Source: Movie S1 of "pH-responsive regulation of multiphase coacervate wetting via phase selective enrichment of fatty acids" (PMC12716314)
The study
The authors make cell-free liquid droplets (coacervates) from charged polymers as models of biomolecular condensates. They add fatty acids such as linolenic acid (LA), whose charge depends on pH, and test how this affects the contact between two kinds of droplet. No living cells are present.

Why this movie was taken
Two separately prepared droplet types were mixed at pH 8.7, then the pH was raised by adding 20 µL of 0.1 M carbonate buffer, pH 9.8. One type contains LA, DEAE-dextran and polyacrylic acid (LA/DEAE/PAA); the other contains PDDA and polyacrylic acid (PDDA/PAA). Red is Nile red, in LA micelles, marking LA/DEAE/PAA. Green is pyranine, a pH-sensitive dye taken up by PDDA/PAA. Brightfield and fluorescence are overlaid in a single panel. Labels read "pH 8.7" and later "After buffer addition"; "70 X" is playback speed (70 times real time), not magnification. No clock is printed; there is a scale bar at lower right, but its value is not legible here.

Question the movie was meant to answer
How do the two droplet types interact at pH 8.7, and does this change after the buffer is added?

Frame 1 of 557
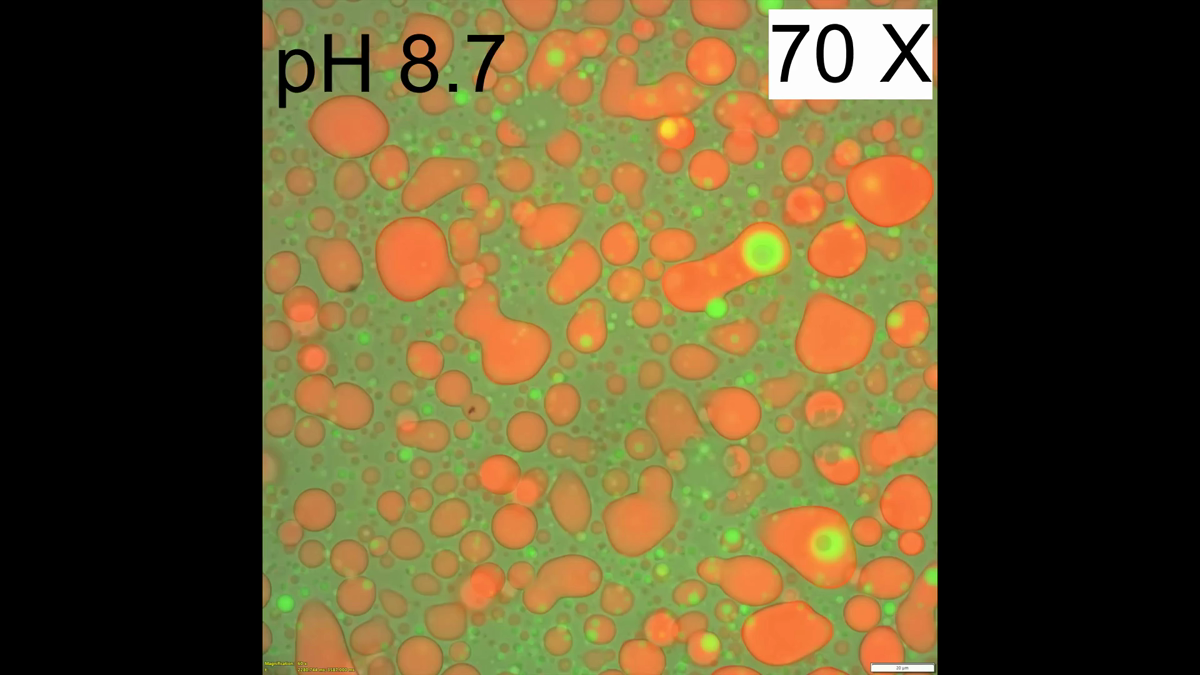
The system is a mixture of two liquid condensates in water, each held together by attraction between oppositely charged polymers. In LA/DEAE/PAA, marked by Nile red, cationic DEAE-dextran binds polyacrylic acid and linolenic acid micelles; in PDDA/PAA, marked by pyranine, PDDA binds polyacrylic acid. For immiscible liquids, the balance of the three interfacial tensions (each droplet against water, and one against the other) decides whether droplets stay apart, adhere or engulf. PDDA keeps its charge at any pH, whereas linolenic acid becomes more anionic and DEAE probably loses positive charge as pH rises, so the buffer should shift that balance.

At pH 8.7 the two phases remain distinct. LA/DEAE/PAA forms the large droplets, many of them dumbbell-shaped or lobed, probably from slow or incomplete coalescence or contact with the glass. PDDA/PAA is mostly small droplets scattered through the medium, with some at the edges of LA droplets or within their outlines. Two larger PDDA/PAA droplets lie wholly inside LA/DEAE/PAA outlines, which suggests engulfment, although this overlay cannot exclude one lying above the other. Contact is therefore present but varied, and a single frame cannot show whether it is progressing. Pyranine also signals from the surrounding medium, and its brightness may change with pH without any droplet moving.

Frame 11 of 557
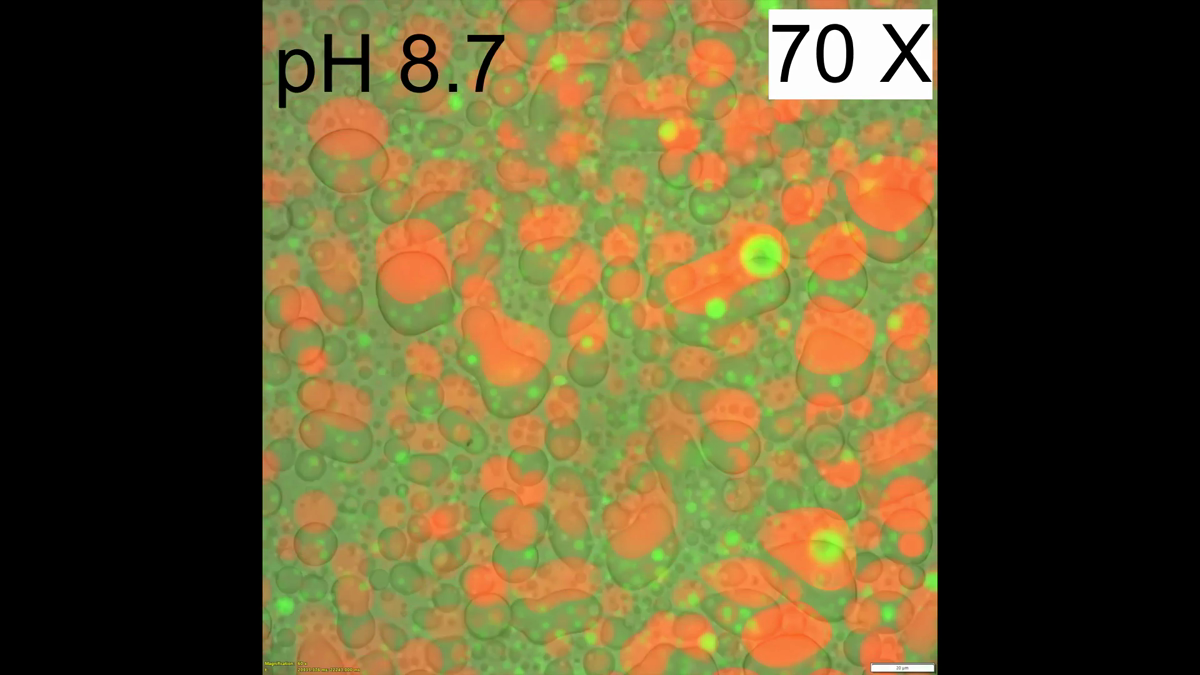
At pH 8.7 the LA/DEAE/PAA droplets are still coalescing with one another, while PDDA/PAA stays a separate phase. A touching pair of LA droplets loses its dividing boundary and becomes one elongated droplet. This supports slow coalescence as one source of the lobed shapes: interfacial tension drives fusion and rounding, while viscosity, and probably adhesion to the glass, slows relaxation.

The contacts between the two phases barely change. The large PDDA/PAA droplet stays within the LA dumbbell's Nile red area, and its smaller neighbour remains attached at the edge without being drawn further in. The phases therefore seem to adhere without mixing, though this interval is too short to exclude slow engulfment.

The apparent two-part droplets in the last frame are not a new phase separation: the brightfield outlines are all displaced the same way from an almost unchanged fluorescence pattern, probably because the sample moved between exposures. No pH response can be inferred yet.

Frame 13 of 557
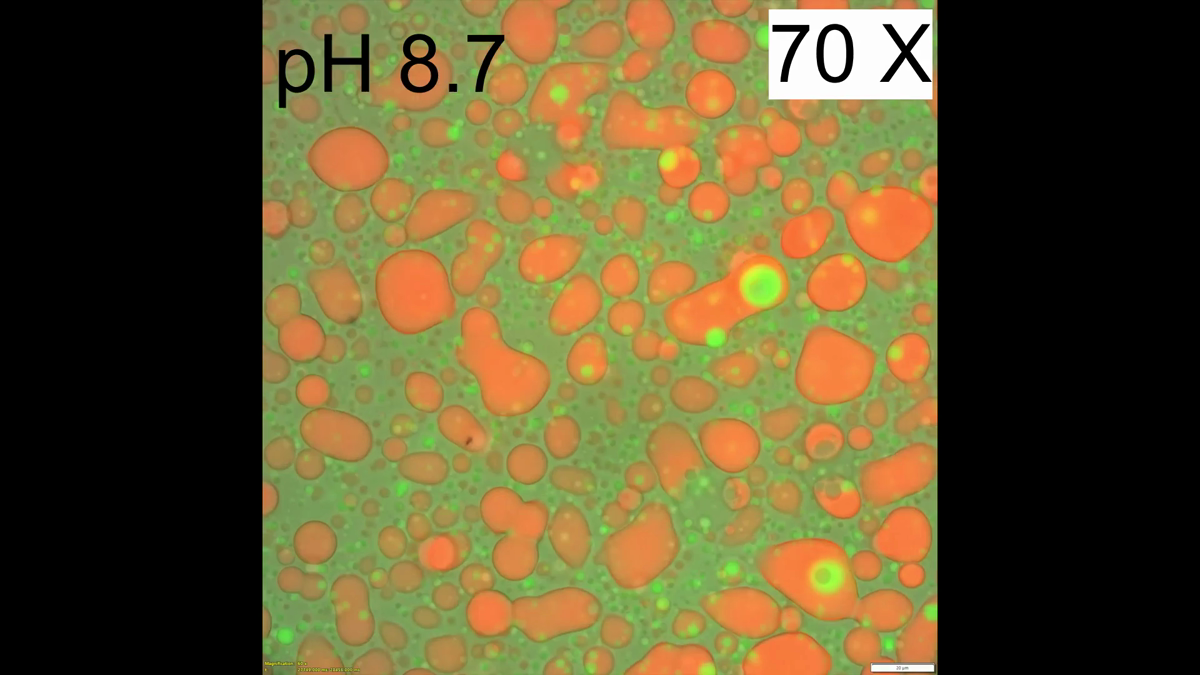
LA/DEAE/PAA keeps coalescing at pH 8.7 while its contacts with PDDA/PAA stay as they were. Three touching LA droplets, still divided by outlines in the last brightfield image, become one three-lobed droplet, and a small neighbouring pair joins, all within about 6 s. Film rupture is therefore fast, while the lobes that remain show slow rounding against viscosity or glass adhesion. Brightfield outlines and Nile red areas now coincide, confirming that the apparent two-part droplets came from sample movement between exposures.

Neither phase mixes into the other, and no new engulfment is visible. The large PDDA/PAA droplet lies inside the LA dumbbell with Nile red all around it, while its smaller neighbour sits across the dumbbell's edge, partly exposed to the medium. Both positions persist, so wetting between the phases is probably favourable, with engulfment slow or stalled by viscosity, although overlap in depth remains possible. Many smaller PDDA/PAA droplets also lie within or along LA outlines. The other large enclosed PDDA/PAA droplet has a dimmer centre, perhaps a watery vacuole.

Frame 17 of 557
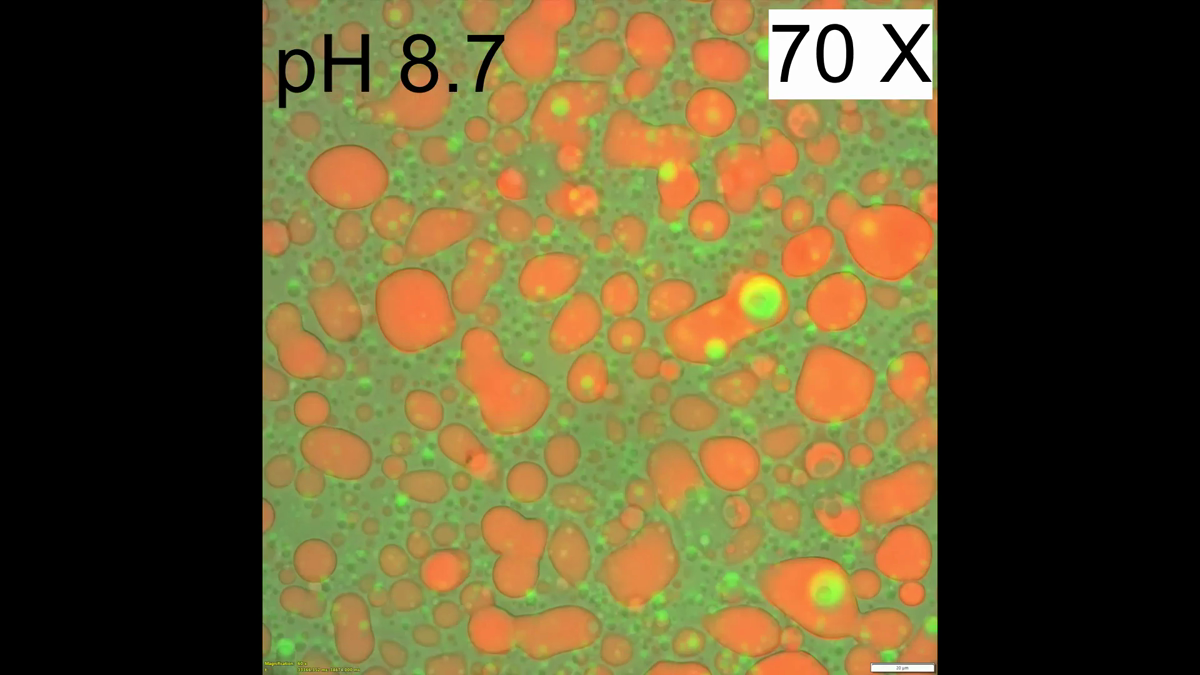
LA/DEAE/PAA keeps coarsening by coalescence at pH 8.7, while PDDA/PAA remains separate. Several touching LA droplets have joined: at the left margin, two become one necked droplet, the largest droplet near the right edge gains a small neighbour as a lobe, and the round LA droplet carrying a PDDA/PAA droplet has merged with a smaller one beneath it. Fusion lowers the total LA-water interfacial area, while the persistent necks suggest viscosity or glass adhesion slows rounding.

The enclosed and edge-attached PDDA/PAA droplets keep their places. The new two-toned look of the large enclosed droplet is not mixing: pyranine is displaced from Nile red in the same direction across the field, again from sample movement between exposures. The offset exposes a pyranine-sized gap in Nile red, so this droplet probably displaces LA phase, favouring embedding over simple overlap. Like phases therefore fuse, whereas unlike phases touch but stay immiscible.

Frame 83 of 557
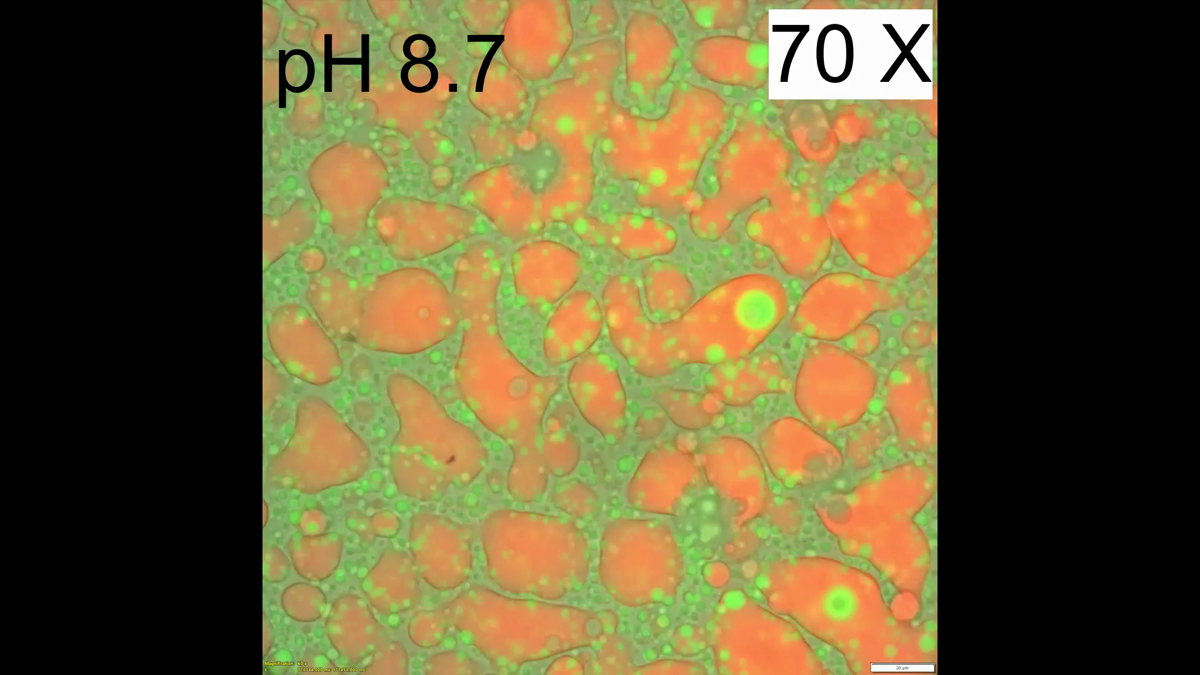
LA/DEAE/PAA now coarsens extensively at pH 8.7, while PDDA/PAA increasingly associates with it without mixing. The LA dumbbell loses its neck, then joins a chain of neighbours that have already fused together. Across the field, many separate LA droplets become large, irregular domains. Blurred LA droplets also come into focus and merge, so sedimentation probably supplies material as well. The domains spread rather than round up, suggesting that glass wetting, along with viscosity, opposes relaxation.

Small PDDA/PAA droplets become more numerous in the medium, along LA borders and within LA outlines. Sharper focus explains some of the early gain, but the later accumulation probably reflects settling, with LA capturing droplets by adhesion or trapping them as it fuses. Overlap in depth could explain some of them. Both large PDDA/PAA droplets stay enclosed, and the edge-attached one persists, so contacts between the phases are now multiplying rather than static. This precedes the buffer, so it is baseline behaviour.

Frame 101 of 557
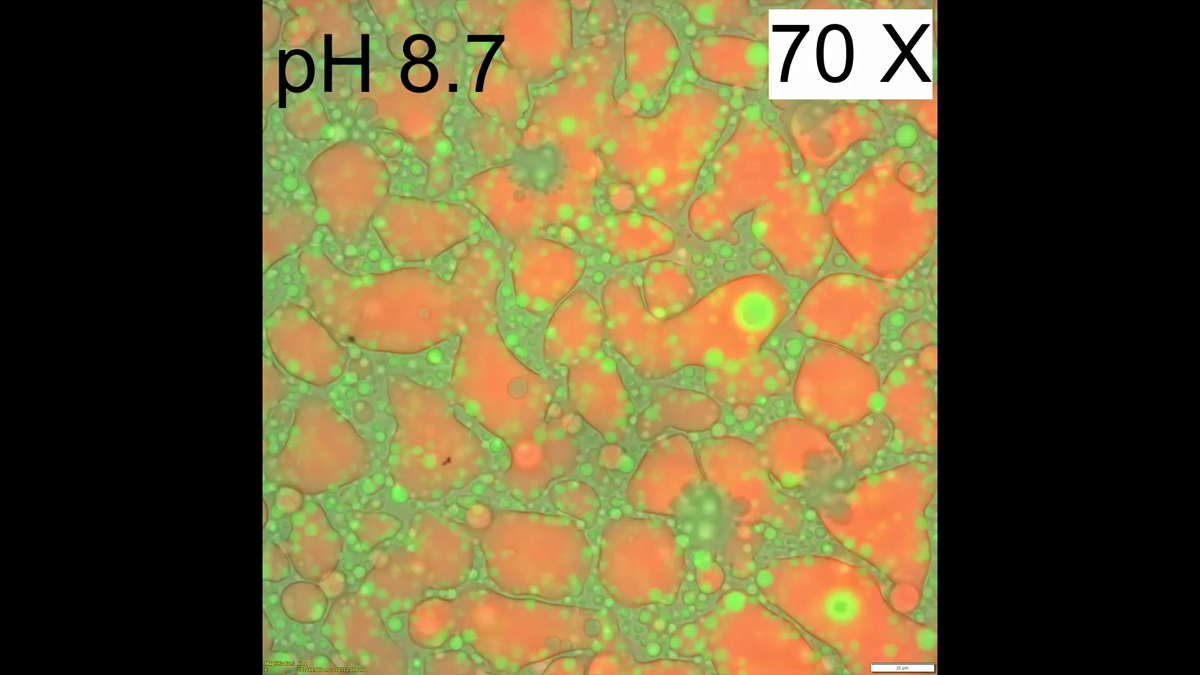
Both condensates keep coarsening at pH 8.7, each within its own phase. The round LA/DEAE/PAA domain at the left opens early into the tall domain beside it, and their neck widens until they form one body. A small, Nile red-rich LA droplet joins a dimmer elongated one below the bean-shaped domain, and the Nile red contrast between them evens out, so their contents apparently mix as liquids. The bean also loses its boundary with the droplet-laden LA domain beneath it. As LA spreads, the watery channels between domains narrow.

PDDA/PAA droplets in these channels become larger and more distinct, probably by fusing with one another, though larger ones may also be settling. More of them line LA borders, mostly without moving inward, so most of the gain in contact looks like capture and crowding. One pair does more: in the channel below the bean, an LA droplet settles into focus beside a free PDDA/PAA droplet, touches it, and by the end overlaps its flank. This could be the start of wetting of one liquid by the other, although stacking in depth is not yet excluded.

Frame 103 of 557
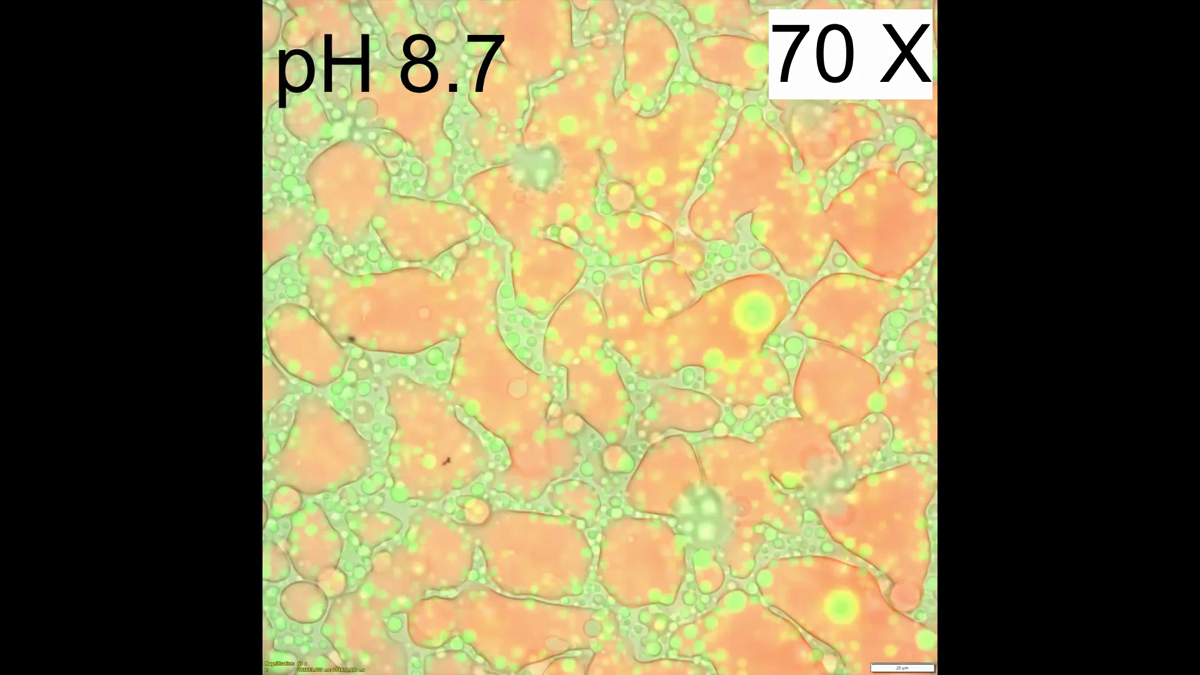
LA/DEAE/PAA is still coarsening at pH 8.7, and it now visibly wets a PDDA/PAA droplet. In the channel below the bean-shaped domain, the LA droplet and the PDDA/PAA droplet that had just touched now share one smooth outer outline, with PDDA/PAA as a cap on one side. LA has spread around part of it within about 6 s, as expected if replacing PDDA/PAA-water interface with LA contact lowers the total interfacial energy. The two signals stay distinct, so this is partial engulfment, not mixing.

The notched LA domain and the large round one near the right edge, pressed together in the last frame, now share a broad neck with no boundary across it. The watery film between them probably drained and ruptured. Sharp cusps show that the join has not yet relaxed. At the lower left, the round Nile red-rich droplet has likewise become the end of its elongated neighbour.

Other PDDA/PAA droplets stay round along LA borders, and the two large enclosed ones remain in place, one still with its dim centre. The paler look is not a pH response, because the whole overlay brightens at once, medium included.

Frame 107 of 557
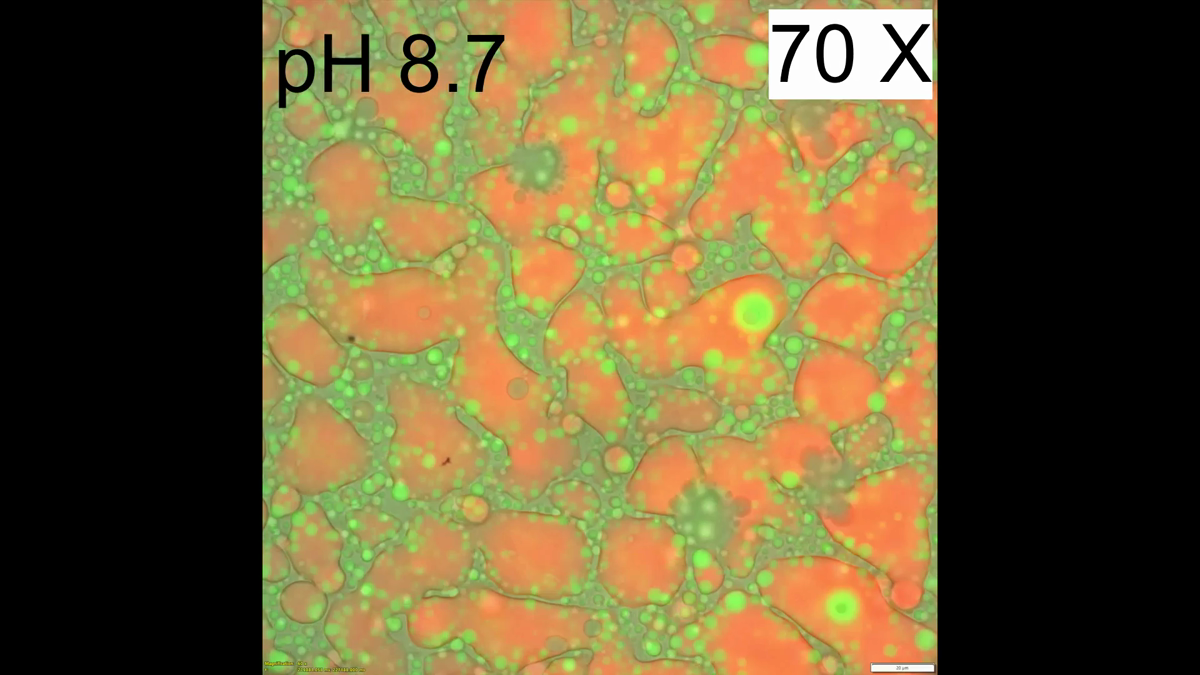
The two condensates are essentially unchanged over this short interval at pH 8.7. The new LA/DEAE/PAA neck near the right edge keeps its width and its sharp cusps, so the fused domain is relaxing slowly, as viscosity or adhesion to the glass would predict. The newly joined LA and PDDA/PAA pair keeps its common outline, with PDDA/PAA still a distinct cap that reaches the water, so partial engulfment has lasted beyond first contact. Other PDDA/PAA droplets remain round along LA borders and in the water channels, with no clear inward movement.

The deeper, more separated signals are not a chemical response: the whole overlay darkens in one step, medium included, reversing the earlier brightening. The lower enclosed PDDA/PAA droplet keeps its dim centre, and small PDDA/PAA droplets over LA domains show an almost pure pyranine signal, which supports contact without mixing. Lobed patches lacking Nile red stand out in some LA domains; these are probably watery pockets or out-of-focus material, and were already faintly visible.

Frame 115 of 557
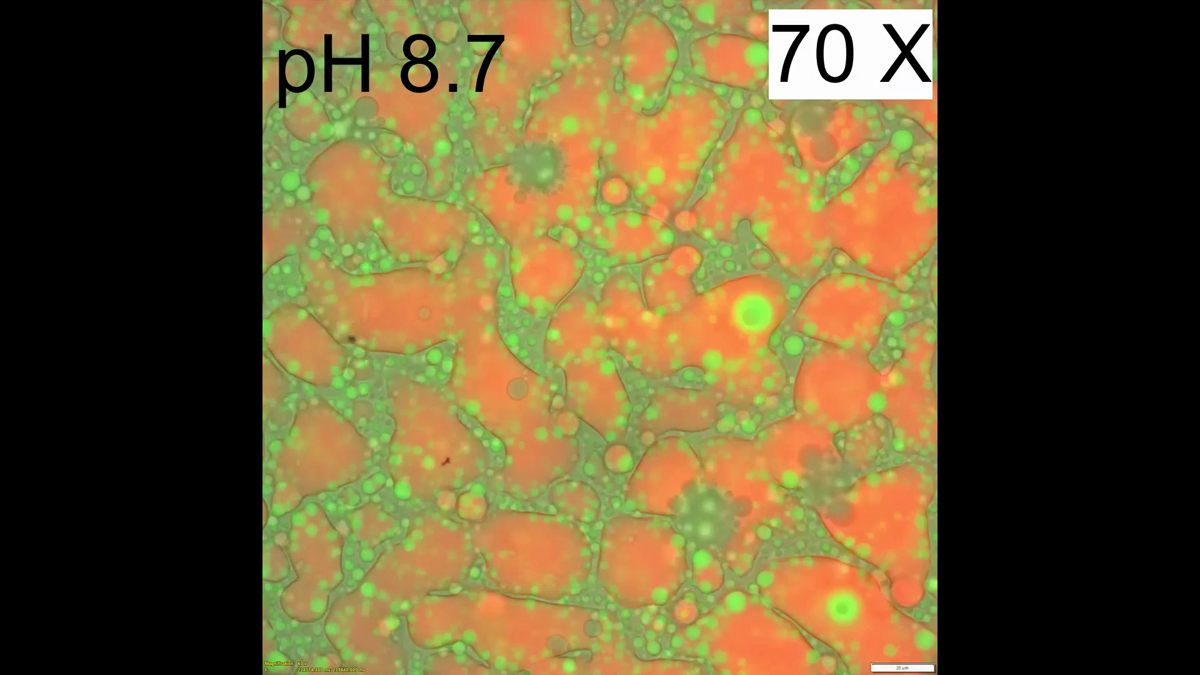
LA/DEAE/PAA continues to coarsen at pH 8.7 in discrete fusion steps. At the lower left, a round droplet first opens into the elongated domain above it and becomes its rounded end. By the end of the interval, a small Nile red-rich droplet has also joined the lobe beneath it, beside the domain holding the large PDDA/PAA droplet. The dim elongated droplet near the centre seems to lose its separate outline too, probably by fusing with a neighbour. Once a contact ruptures, droplets join quickly, but larger domains stay angular, so film drainage probably sets when fusion starts and viscosity or glass adhesion slows relaxation. Small LA droplets sharpening into view suggest that settling still supplies material.

Most PDDA/PAA stays as separate, round droplets along LA borders and in the water channels, and both large enclosed droplets remain in place. The LA droplet that wrapped a PDDA/PAA droplet rounds up around it, yet the PDDA/PAA still reaches the outer edge as a lens. This partial engulfment without mixing, seen before any buffer, shows that LA can wet PDDA/PAA at pH 8.7, though it goes no further here.

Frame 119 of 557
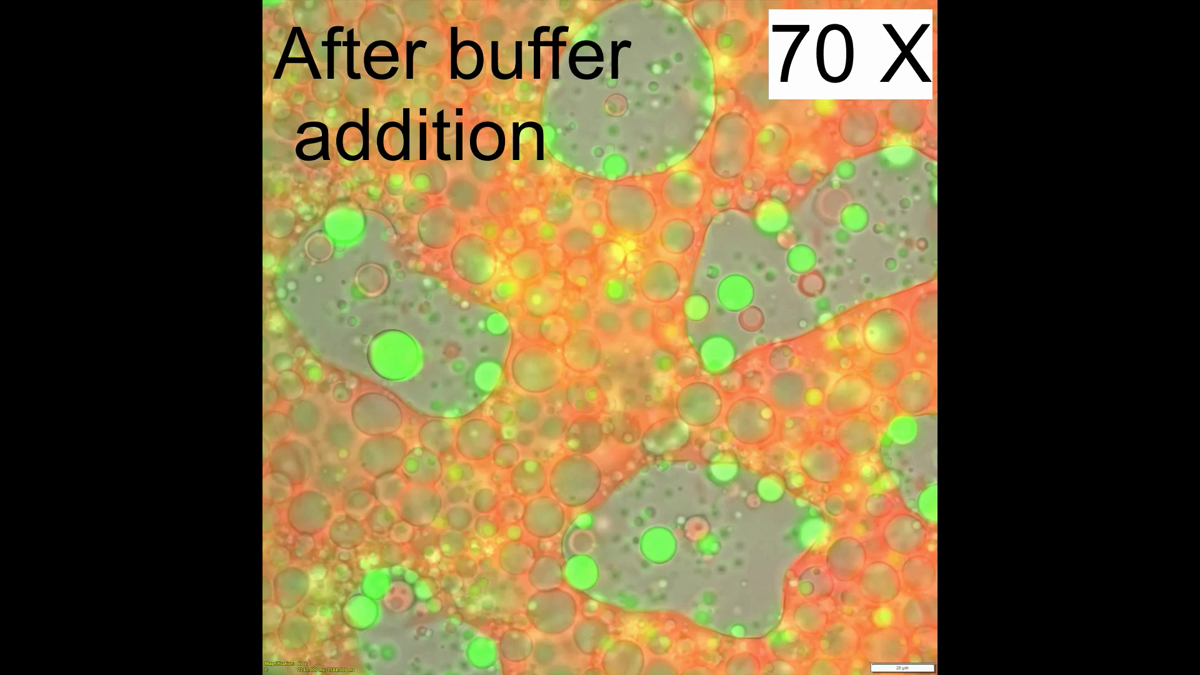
After buffer addition, LA/DEAE/PAA forms a nearly continuous phase packed with round vacuoles, and water survives as large, smooth-edged lakes. The vacuoles mostly lack Nile red, so they are probably watery, with some holding pyranine-rich material. Raising pH should make linolenic acid more anionic and weaken DEAE's positive charge; that rebalancing, together with added salt, could drive water to separate inside the LA phase. In a companion movie of this study, droplets also turn vacuolated behind a basic front spreading from urease beads, without stirring in buffer, which favours a pH response, although mixing could also have trapped water here.

PDDA/PAA persists as immiscible droplets: some float in the lakes, while many sit on LA borders, partly exposed to water, as in partial wetting. Pyranine overlapping Nile red within LA suggests embedded or overlying droplets. The lakes carry less pyranine signal than the earlier medium, through stronger uptake, dilution or changed exposure.

This is a new recording: the printed clock restarts near 2 s, the delay after buffer addition is not shown, and no earlier droplet can be traced. The transition itself was not seen, so engulfment or release cannot yet be judged.

